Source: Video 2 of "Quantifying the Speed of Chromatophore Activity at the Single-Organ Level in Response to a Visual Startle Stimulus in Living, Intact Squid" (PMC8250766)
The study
The authors present brief light flashes to intact, unrestrained adult squid, Doryteuthis pealeii, film the skin close up, and track the surface area of individual chromatophores (pigment organs in the skin) over time. Three body regions were filmed in separate sessions: head/arms, mantle and fin.

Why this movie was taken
It appears to be an example of the close-up recordings, from one body region of one animal. Which region is not stated; the mantle is possible but unsure. The squid rested in a white tank under a constant overhead light, in which animals took on a lighter skin tone. No dye or label is used; colours are natural. Flashes lasted about 100 µs, from 50 cm above, 10 s apart, at an intensity chosen to minimise jetting. Recording was at 60 frames per second; the playback speed, flash time in this clip and scale are not given.

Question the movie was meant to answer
Does chromatophore area change around a light flash and, if so, in which direction, when and for how long?

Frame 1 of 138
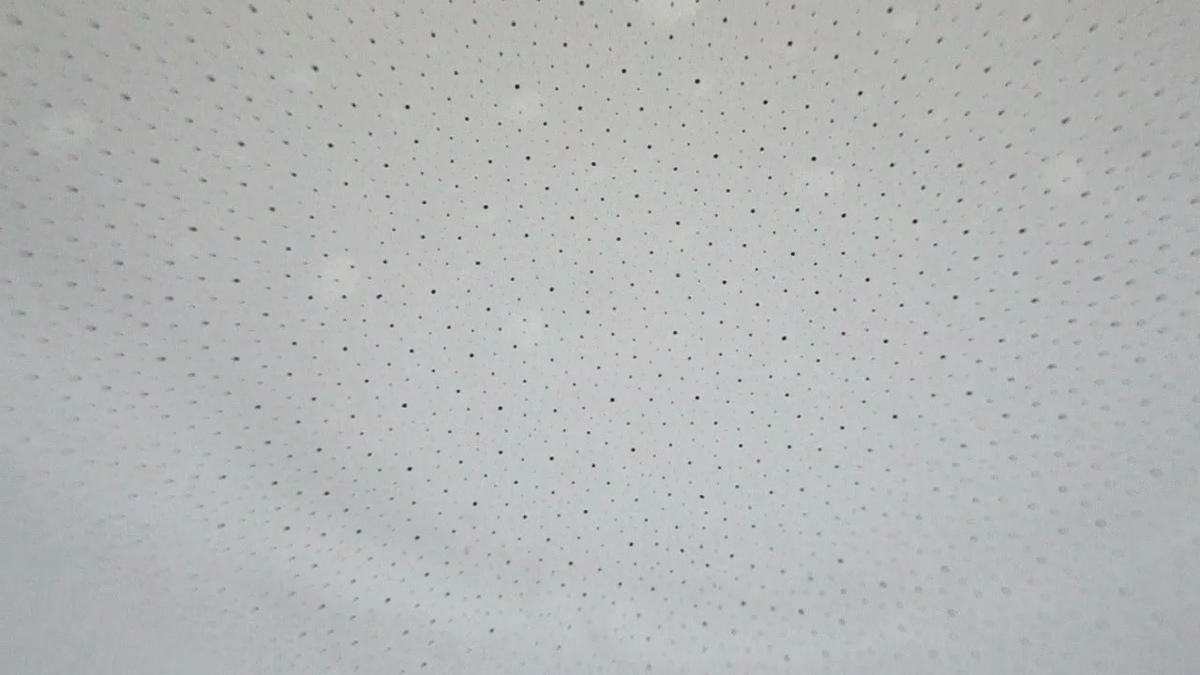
Nearly all of this squid's chromatophores are retracted, and the skin is pale. Each dark point is a single organ: an elastic sac of pigment granules inside one cell, ringed by radial muscle fibres. In cephalopods generally, motor neurons in the brain's chromatophore lobes release glutamate onto these fibres. The fibres contract within a fraction of a second and stretch the sac into a broad disc; when drive falls, the muscles relax and the sac recoils. Area therefore reports muscle tension, and through it largely neural drive.

Here the sacs are compact dots separated by wide stretches of bare, pale skin, so radial muscle tone is probably low, consistent with the lighter tone the animals took on in the white tank. Larger, darker organs are spaced apart with smaller, fainter ones between them, probably a mix of ages and pigment classes, since new chromatophores are known to be inserted between older ones. Sacs toward the edges look smeared by optics or skin curvature, so their outlines are poor guides to area.

The experiment asks whether a brief flash changes this drive. The eyes and brain are the likely route, although opsins are also reported in this species' skin. From such a contracted baseline, expansion would be easier to detect than further retraction.

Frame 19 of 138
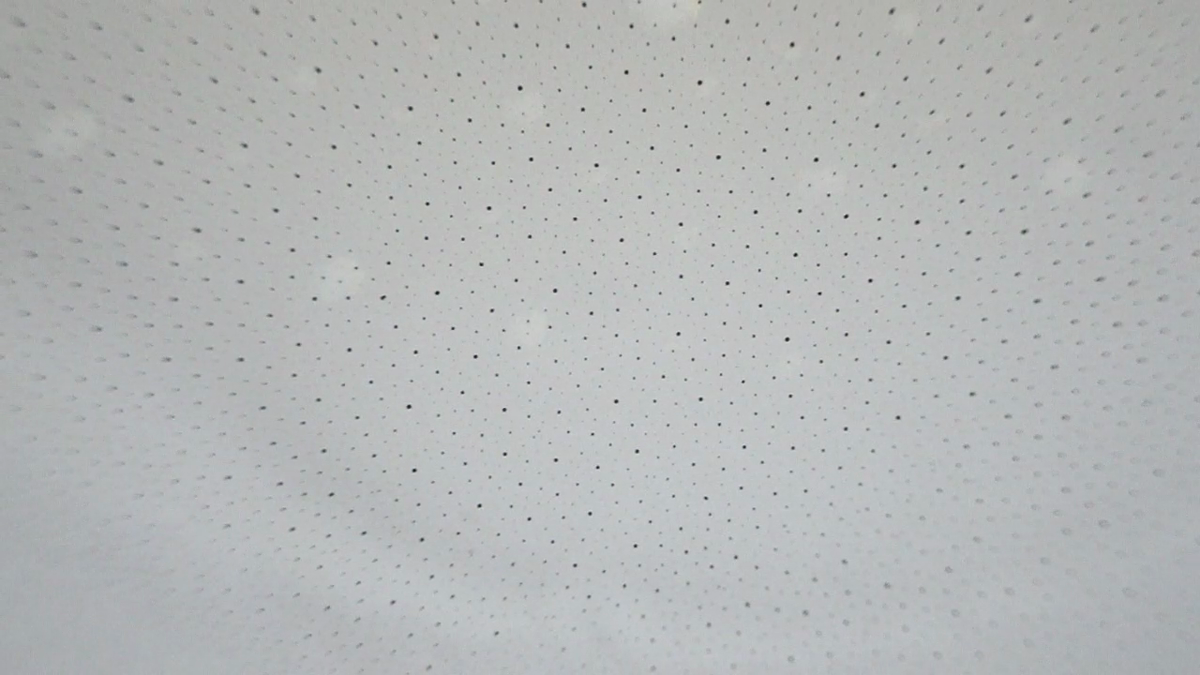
The chromatophores hold their retracted state: the same organs can be followed throughout, and none visibly expands or shrinks, whether large and dark or small and faint. Radial muscle drive has therefore probably stayed low and steady, with each sac held small by its own elasticity, a state that needs little muscle work.

The whole array shifts slightly together while neighbouring organs keep their spacing almost unchanged. This looks like the resting animal moving or drifting a little, perhaps with ventilation, rather than muscles acting on individual sacs.

No flash is evident, but a pulse of about 100 µs could easily be missed between exposures, so I can't tell whether this is a pre-flash baseline or the delay before a response. The interval is brief, about 0.3 s if the file plays in real time and only about 75 ms if it is slowed four-fold. Its value is as a quiet reference: a later synchronous change in area would stand out from this steadiness.

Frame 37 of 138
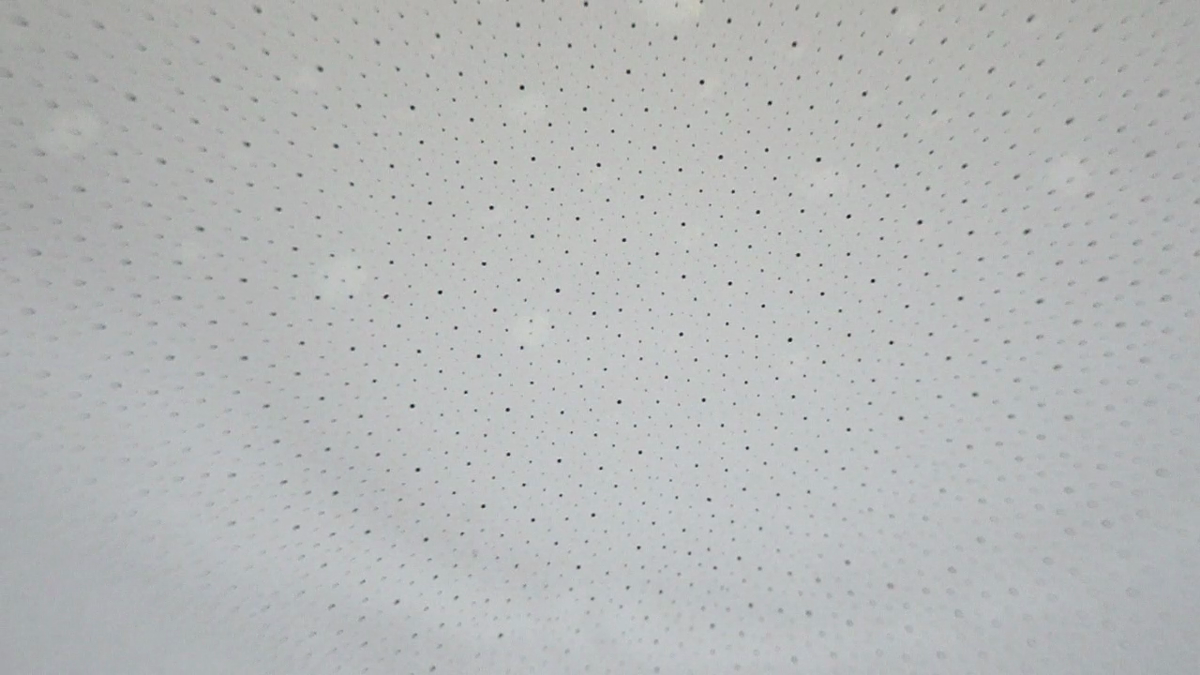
The chromatophores stay retracted through this interval. The same large dark and small faint organs keep their sizes, and none shows an expansion larger than frame-to-frame variation. The array again slides very slightly as a unit, consistent with slow body or water movement rather than sac muscles acting.

No single organ or local patch visibly twitches either. Because each motor neuron in squid is known to drive a small group of chromatophores, stray firing could show up as scattered organs or clusters briefly enlarging. Its absence suggests that the motor pool serving this skin is nearly silent, though twitches too small for this resolution would be missed.

If a flash has already occurred, it has produced no visible expansion yet; if not, the quiet baseline simply extends, to about 0.6 s in total in real time or about 0.15 s if playback is slowed four-fold. The frames don't separate these possibilities, and further shrinkage of such small sacs would be hard to see by eye.

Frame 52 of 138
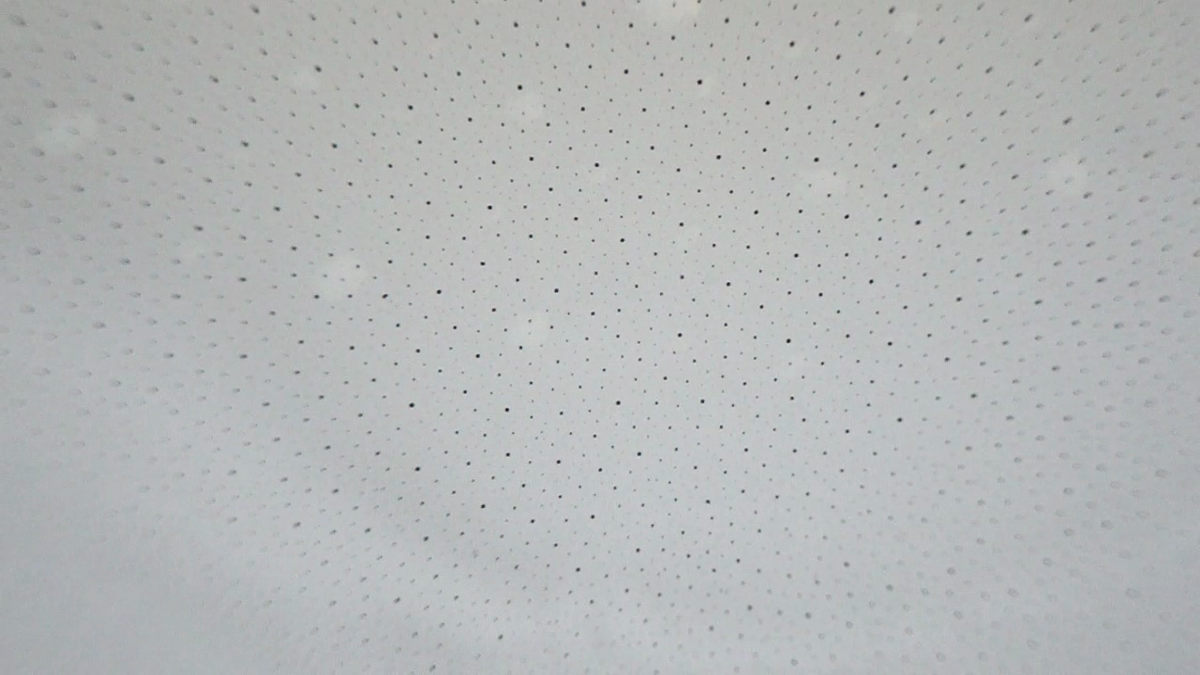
The chromatophores are still retracted, so radial muscle drive probably remains low. The same large and small organs keep their sizes and spacing, with no local twitch or coordinated expansion, and the array shifts only slightly as a unit. A soft band of shade beside the best-focused skin changes a little, but the sacs within it do not enlarge, so this is more likely lighting or body-surface curvature than pigment being spread.

The longer quiet stretch shifts the odds a little. About 0.85 s has now passed if playback is in real time, or about 0.2 s if it is slowed four-fold, and squid chromatophore muscles are known to act within a fraction of a second. A flash near the start of the clip should therefore probably have produced any fast expansion by now, which makes a pre-flash baseline more likely. Still slower playback, or a flash that failed to recruit these motor neurons, would look the same.

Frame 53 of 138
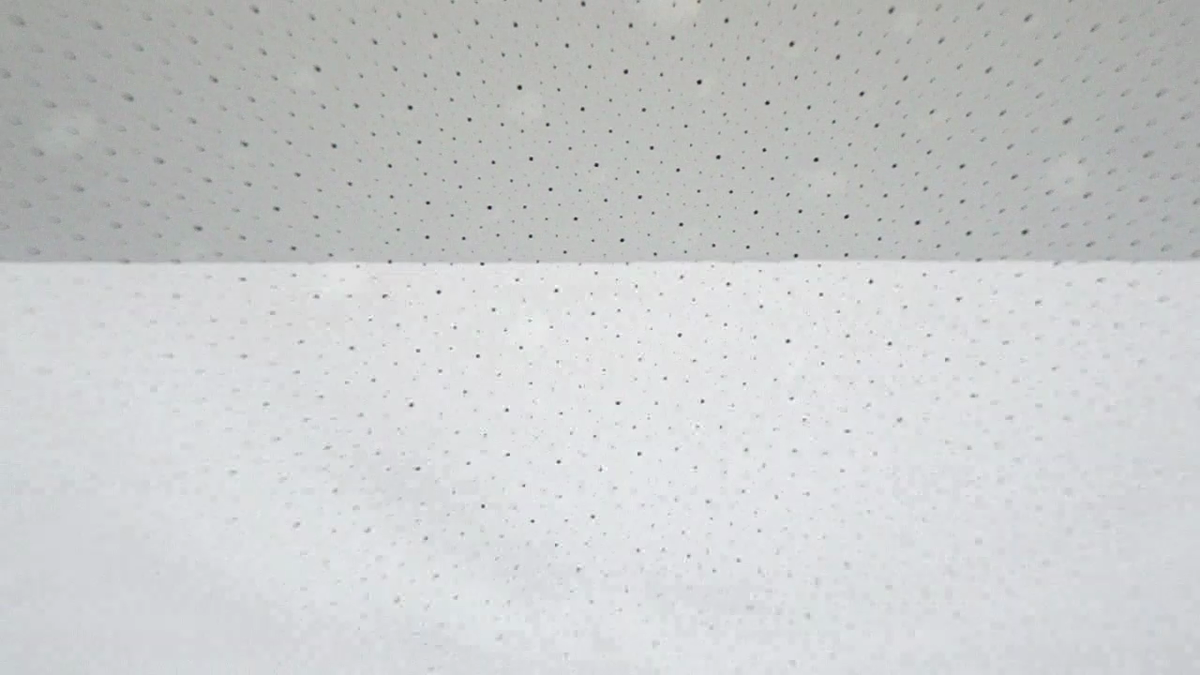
The squid has just received the flash, and its chromatophores have not yet responded. Part of the skin brightens abruptly along a straight edge crossing the array; a rolling shutter caught the very short pulse partway through readout, so this edge is not a boundary in the skin. On the unbrightened side the sacs keep their size and position. On the other side many look paler or smaller, but bare skin whitens with them, so this is flash overexposure, or a pre-flash image mixed with an overexposed one, and can't be read as retraction.

No response is expected this soon. Photoreceptor transduction, relay through the optic and chromatophore lobes, conduction to the skin and muscle contraction would together probably take longer than one camera exposure of about 17 ms. A direct skin opsin route would probably need time too.

This settles the earlier uncertainty: the preceding frames were baseline before this flash, and the pulse was not missed between exposures. The file's frames need not be camera exposures, so counting from here gives only an approximate response delay.

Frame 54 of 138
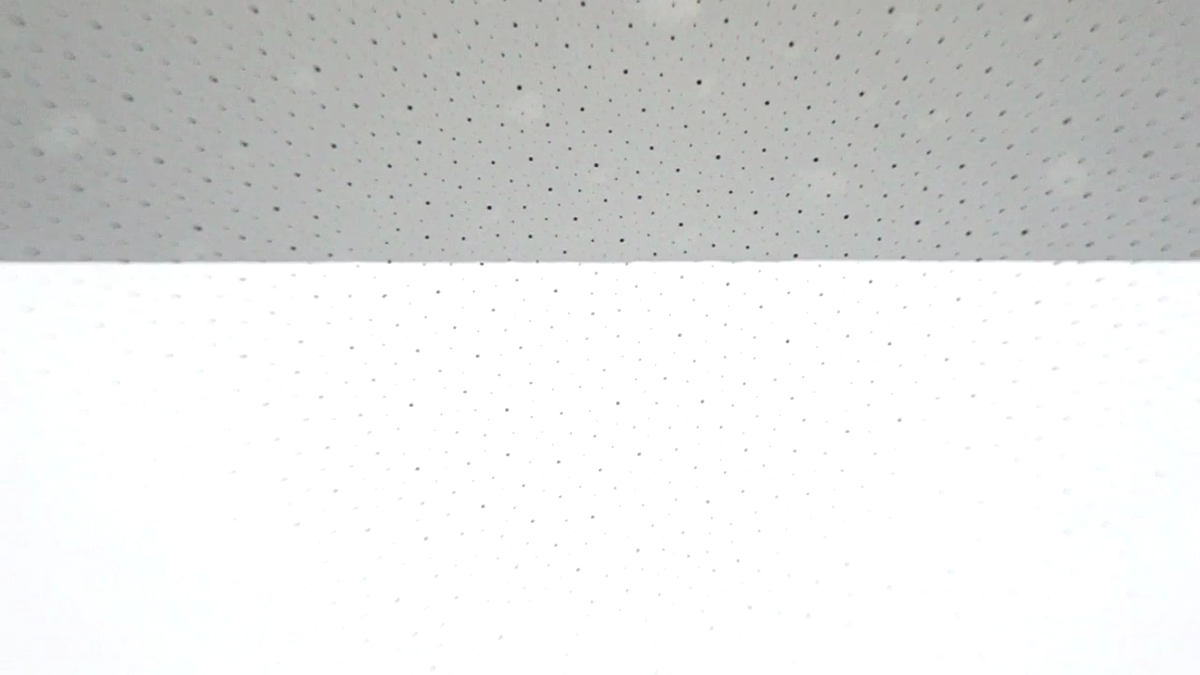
The chromatophores still show no response to the flash, and this frame probably captures the same instant as the last one. The bright edge crosses the array at exactly the same place, and the sacs outside it match in size and position. A second pulse is unlikely, because flashes were 10 s apart and would rarely catch the shutter at the same row. These two frames are probably one camera exposure repeated or blended in the file, so they may not mark 1/60 s of response time.

The sacs outside the flashed area may even have been read out just before the pulse, so their steadiness says little about latency. Within it, skin is almost wholly saturated and only faint traces of the darkest sacs remain. These are probably the last of the pre-flash image still fading out, and the loss is not muscle relaxation. Any neural signal is probably still upstream of the radial muscles, in photoreceptors or early brain relays.

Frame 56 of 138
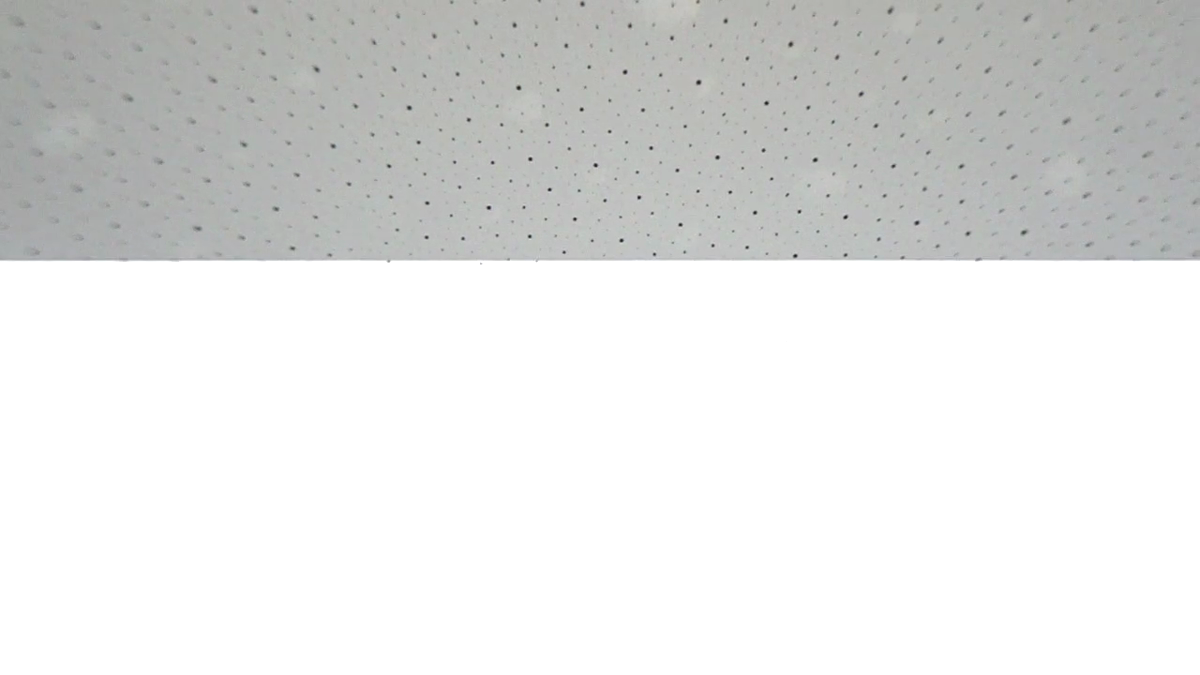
The chromatophores have still not visibly responded: every sac that can be followed keeps its size and position, so the radial muscles are probably still slack. The flashed skin has gone from pale with visible dots to fully saturated behind the same fixed edge, and its chromatophores cannot be assessed. This is not pigment vanishing or sacs retracting.

A pulse of about 100 µs cannot itself brighten over several frames, so the file is probably slowed and fades a pre-flash image into one flash exposure. The sacs still in view may have been read out before the pulse, so they report resting muscle tone more than latency.

These frames may therefore span only about one camera frame, around 17 ms. In squid photoreceptors, light is known to act through a Gq and phospholipase C cascade, so the signal may still be in the retina or early relays.

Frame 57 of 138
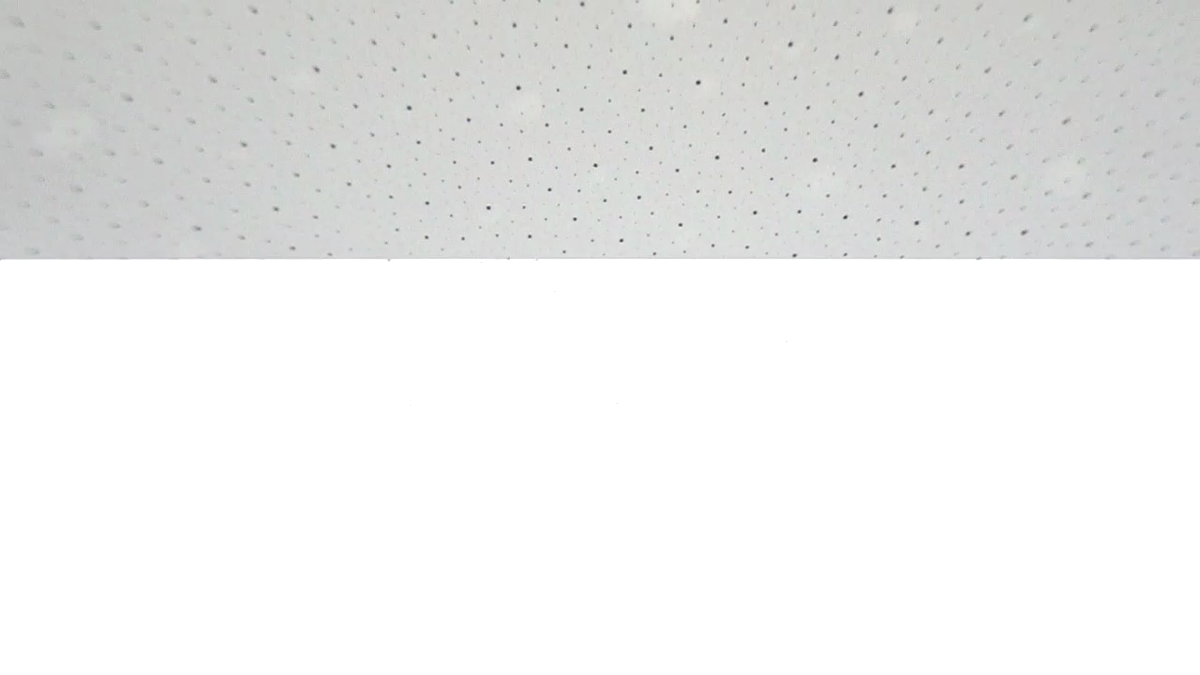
The chromatophores still show no muscle response. In the skin outside the saturated area, every sac that can be followed keeps its position and neighbours, and none spreads into a disc. Pale skin and pigment lighten together across this strip, and the faintest sacs lose their margins. That fits added light or image blending better than recoil, which should shrink individual sacs while leaving the skin between them about as bright as before. The apparent thinning therefore can't be counted as retraction. The saturated skin still gives no usable measure of area.

Because the strip is now brightening too, the file is probably fading into a second bright camera frame. Even so, probably only one or two camera frames, some tens of milliseconds at most, have passed since the pulse. The radial muscles are probably still slack, with any signal still in the photoreceptors, brain relays or motor nerves.

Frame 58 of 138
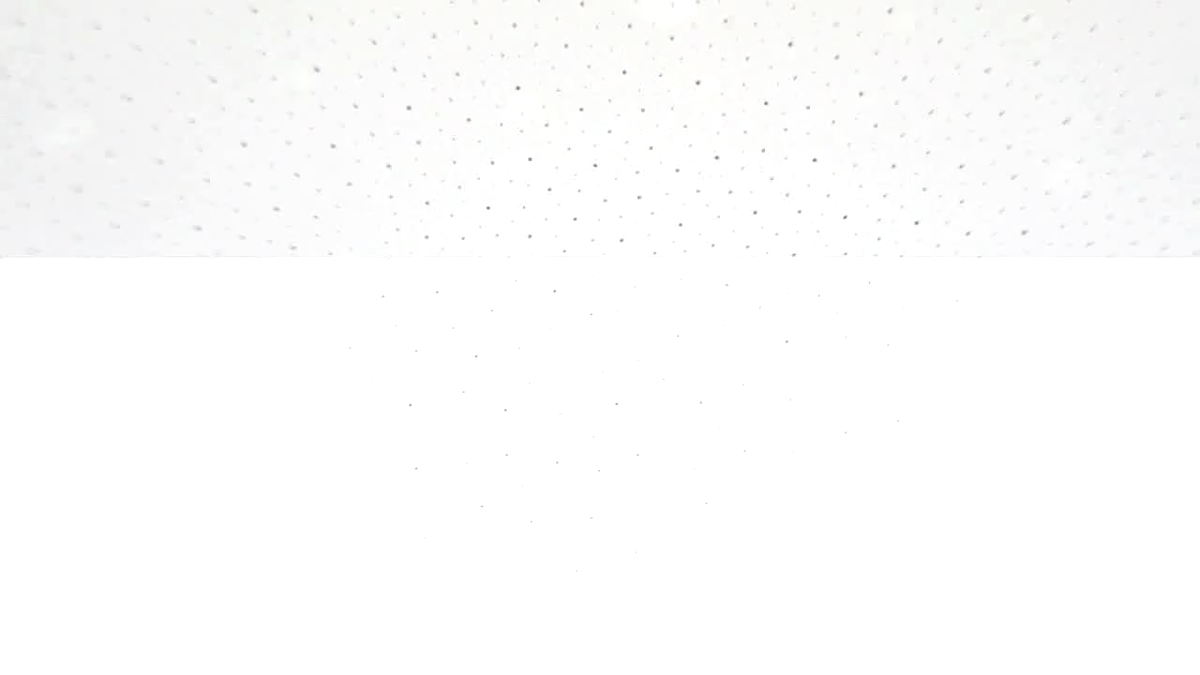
The chromatophores still show no muscle response: in the strip of skin outside the saturated area, the sacs stay compact and keep their positions and neighbours while skin and pigment wash toward white together. Some of the darker sacs are reappearing in the saturated skin, a few exactly where faint traces lay before. They are becoming visible again, not re-expanding, and their small size can't be measured because overexposure still erases their margins.

With one area whitening as the other recovers across the same edge, the rolling shutter probably split a single pulse between two successive camera frames, which the file is now fading between. The sacs still visible in the whitening strip would then belong mainly to the earlier frame, read out there just before the pulse, while those returning in the recovering skin come from the next frame, at most a frame or so after it. Any signal is probably still in the photoreceptors or early relays, with the radial muscles not yet recruited.

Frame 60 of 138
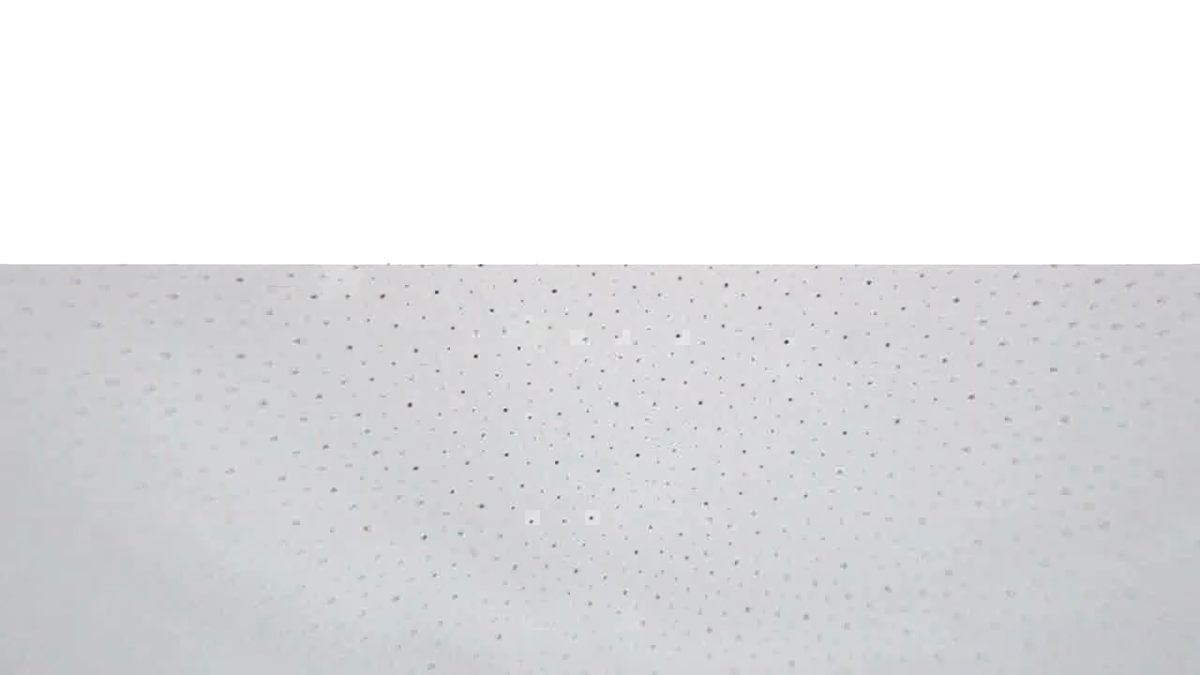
The chromatophores in the newly recovered skin are still retracted, giving the first clear look at sacs after the flash. As normal exposure returns there, the large dark organs and the small faint ones between them reappear as compact dots in the same arrangement, and none has spread into a disc. The radial muscles have therefore probably not yet pulled on these sacs. A small change in area would be missed, since image quality is still rebuilding around some organs.

The skin on the other side of the edge is now fully saturated, so its sacs can't be assessed. This reversal strengthens the idea that the shutter split one pulse between two successive camera frames. The recovered sacs were then probably imaged no more than about 17 ms after the pulse. Any expansion must start later than that, which leaves time for phototransduction, brain relays, nerve conduction and muscle activation, though the frames don't show which of these steps is under way.

